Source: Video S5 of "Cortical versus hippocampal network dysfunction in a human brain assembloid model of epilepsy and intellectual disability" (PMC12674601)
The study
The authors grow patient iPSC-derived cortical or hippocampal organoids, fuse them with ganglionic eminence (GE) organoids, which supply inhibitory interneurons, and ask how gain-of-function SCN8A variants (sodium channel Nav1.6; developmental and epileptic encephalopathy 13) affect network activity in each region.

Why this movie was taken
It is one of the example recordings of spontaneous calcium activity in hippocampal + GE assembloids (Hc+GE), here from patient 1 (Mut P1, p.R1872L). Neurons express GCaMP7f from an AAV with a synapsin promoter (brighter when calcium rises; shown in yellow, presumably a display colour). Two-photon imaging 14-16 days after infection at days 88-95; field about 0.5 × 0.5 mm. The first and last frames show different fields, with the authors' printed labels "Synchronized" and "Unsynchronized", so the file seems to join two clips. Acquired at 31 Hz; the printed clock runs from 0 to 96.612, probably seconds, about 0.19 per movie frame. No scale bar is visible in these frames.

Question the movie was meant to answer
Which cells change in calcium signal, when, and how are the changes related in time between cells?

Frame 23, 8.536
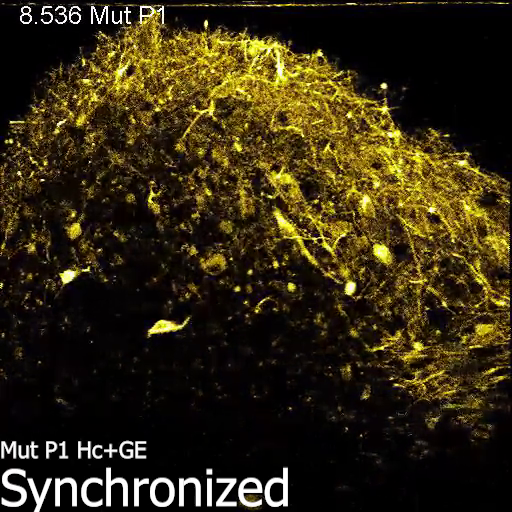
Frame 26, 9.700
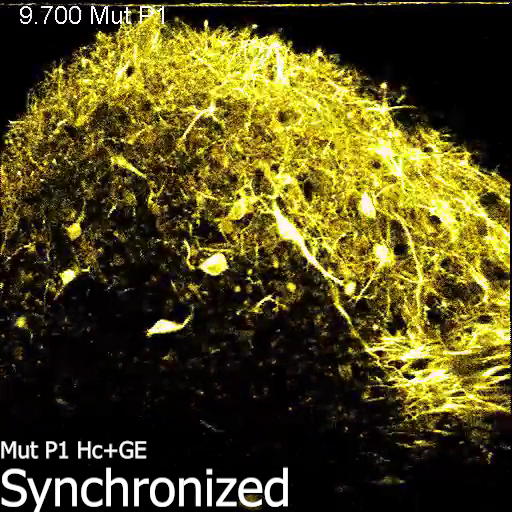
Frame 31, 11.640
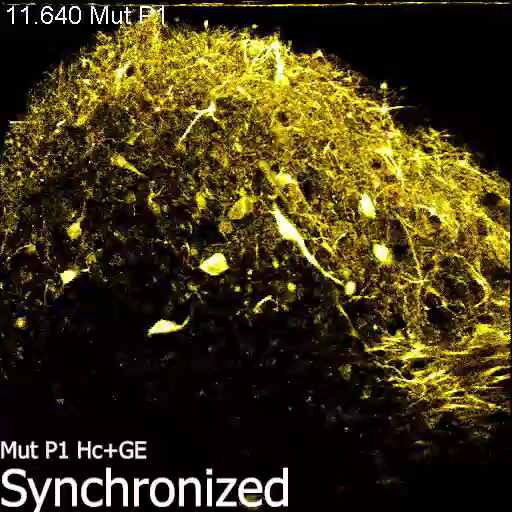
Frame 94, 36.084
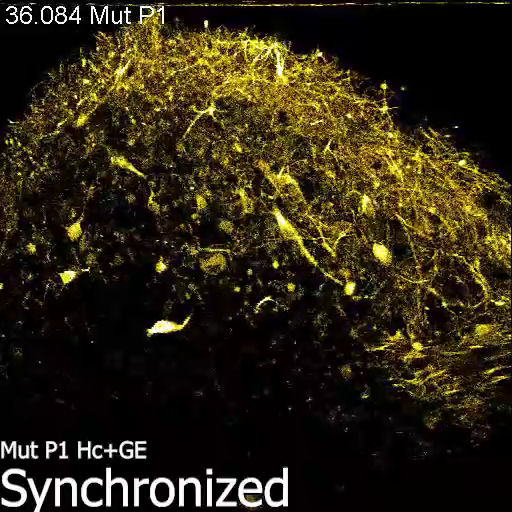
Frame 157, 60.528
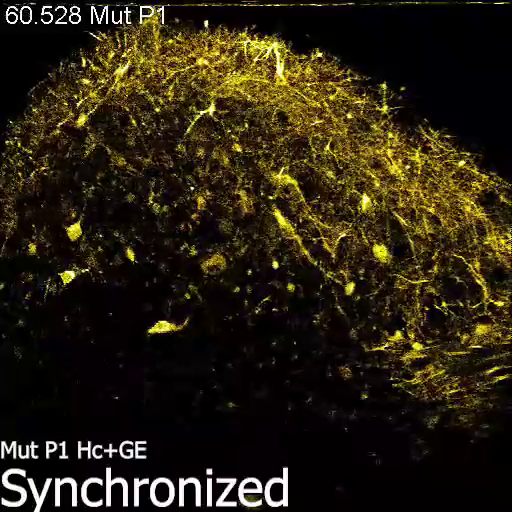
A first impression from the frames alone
One neuron leads all ten network events, whether two or nearly all regions follow. The tapered cell fires in every event from about clock 10 to 90 and reaches half its rise before the rim neuropil, usually by 0.2-0.6 s (from the earlier notes). At 71.004 it is already rising while the rest is quiet; at 71.780 most of the field is lit. At about 62 it fires fully but the fibres and the elongated neuron do not follow. Its response looks close to all-or-none while the network response is graded. That fits a pacemaker or hub, but also the first visible follower of a drive outside the plane. Leading hub interneurons are known from immature hippocampus; the identity here is unknown, and the lead spans only one or two movie frames.

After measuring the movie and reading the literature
A nine-second beat that sometimes fills the field
In one recording of an epilepsy-variant hippocampal assembloid, a tapered neuron lit up ten times at intervals of about nine seconds, usually slightly before the surrounding tissue, but a neurite about 0.18 mm away lit up with it and only two of the ten beats spread to almost the whole field, so the neuron is not shown to be a sole leader.

Two tests that leadership needs could not be run: onsets in the raw 31 Hz data, and silencing the cell. A third, whether this cell alone is first, came out against the claim.

What is seen is still clear. In this one field the tapered neuron brightens in 10 of 10 events at a mean interval of 8.95 s (CV 0.07). Its process rises by similar amounts each time, while rim neuropil varies more than twentyfold and fibres range from no response to strong. Two of the ten events fill almost the whole field.

By half-rise the neuron precedes the rim in 9 of 9 measurable events (0.04-0.65 s), the elongated neuron in 8 of 8 and the fibres in 7 of 7. In the first full event it has done half its rise when the rim has done 4%. Unsaturated pixels give the same timing. But frames are 0.388 s apart; in small events the lead is under one frame, and at a 20% threshold the rim is level in one event of nine.

It is not alone. A neurite strip about 0.18 mm away fires in all ten events, within 0.1 s of it in nine, although 0.28 s later in the largest. A small dim region at (126,87) is earlier in 8 of its 9 events. In small events 12-27% of measurable regions cross half-rise first, many perhaps by noise. A further 76 of 246 regions respond in at least nine events with a median lag of 0.25 s; these were selected for event-locked brightness and are not a count of cells.

My reading is that the neuron is one early member of a rhythmic set whose beats usually stay partial. Whether the set drives the two full events, or reports a source outside the plane, is untested, as is the cell's identity. None of three other movies showed an equivalent, with few events and coarse sampling.

The paper probably plots this clip in Figure 3G, Mut P1 lower panel: ten event columns fit the movie within 0.23 s, although the printed scale bar implies a span about 10% shorter. Only two events are boxed; the eight partial beats are visible but unremarked, and I found no onset order in the passages read.

Early-firing cells are known: hub interneurons in neonatal mouse hippocampus, burst leaders in rat cultures, sender units in human organoids. Partial beats with occasional full bursts recall burstlets. What remains is a correlational human example, n = 1 recording.

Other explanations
1. Single causal pacemaker or hub. For: 10/10, regular, rim never earlier by half-rise (9 of 9), strip later by 0.28 s in the largest event. Against: strip coincident in nine of ten events, region (126,87) earlier in 8 of 9, small-event lead under one frame, no perturbation. About 10%.

2. The cell is a passive early reporter of a drive outside the imaged plane. For: one optical plane of thick tissue; distant neurites start together. Against: nothing decisive. About 25%.

3. Lead made by clipping, compression or rise shape: a brisk single-cell burst reaches half-rise before a summed neuropil signal. For: small-event leads are sub-frame, and 21-45% of regions cross 20% earlier there. Against: unsaturated pixels agree; in event 1 the elongated soma, also a single cell, is at 6% when the tapered one is at 48%. About 8% as the whole account; for the small-event lead alone it remains a serious possibility.

4. Movement or focus shift. Against: selected structures brighten while others stay nearly flat. Under 2%.

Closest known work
Nearest opened: PMC7486410 (passages). Stimulating early-born hippocampal GABA cells locked network bursts in 6/6 cells, GDP onset 2.2 +/- 0.9 s later; it cites CA3 work where hub cells anticipate bursts. Same: a cell ahead of bursts in immature hippocampal tissue. Differs: mouse, identified cells, causal test. Left as new here: only a correlational example in human assembloid tissue, with 8 of 10 beats staying partial.

PMC3704672 (passage): rat cultures with 'major burst leaders' consistently firing earlier. Differs in species and in electrode recording.

PMC9338020 (passages): human organoid 'sender' units, 15.4% of nodes, from spike timing. Differs: no assembloid, no calcium onsets.

PMC10634953 (passages): burstlet theory, weak synchrony in a subset driving rhythm with separable bursts. Same shape; brainstem and modelling.

PMC13054417 (passages): same group's protocol with synchrony and connectivity analysis; no onset order in passages read.

PMC6739638 (passages): synchronized and non-synchronized activity in human organoid-derived networks; no lead cell in passages read.

PMC12674601 (source): probably plots the same recording; no leader analysis seen.

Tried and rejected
Unique-leader claim: rejected, because strip (265,170) coincides with the cell in nine of ten events and region (126,87) is earlier in 8 of 9.
Split-half selection: earliest regions were others, not the tapered cell; (126,87), (47,256), (262,54) and (225,101) kept small negative lags in both halves.
Saturation as cause: unsaturated pixels give the same timing.
Keyframe artefact: 30-frame spikes do not match onsets.
Event interval as predictor of size: not tested formally; the longest interval (9.82 s) precedes one of the weakest events (frame 48), which follows a full one.
Leader search in S2, S4, S6: no convincing equivalent, poor sampling.
Not done: S1, S3, image of Figure 4; raw 31 Hz data unavailable.

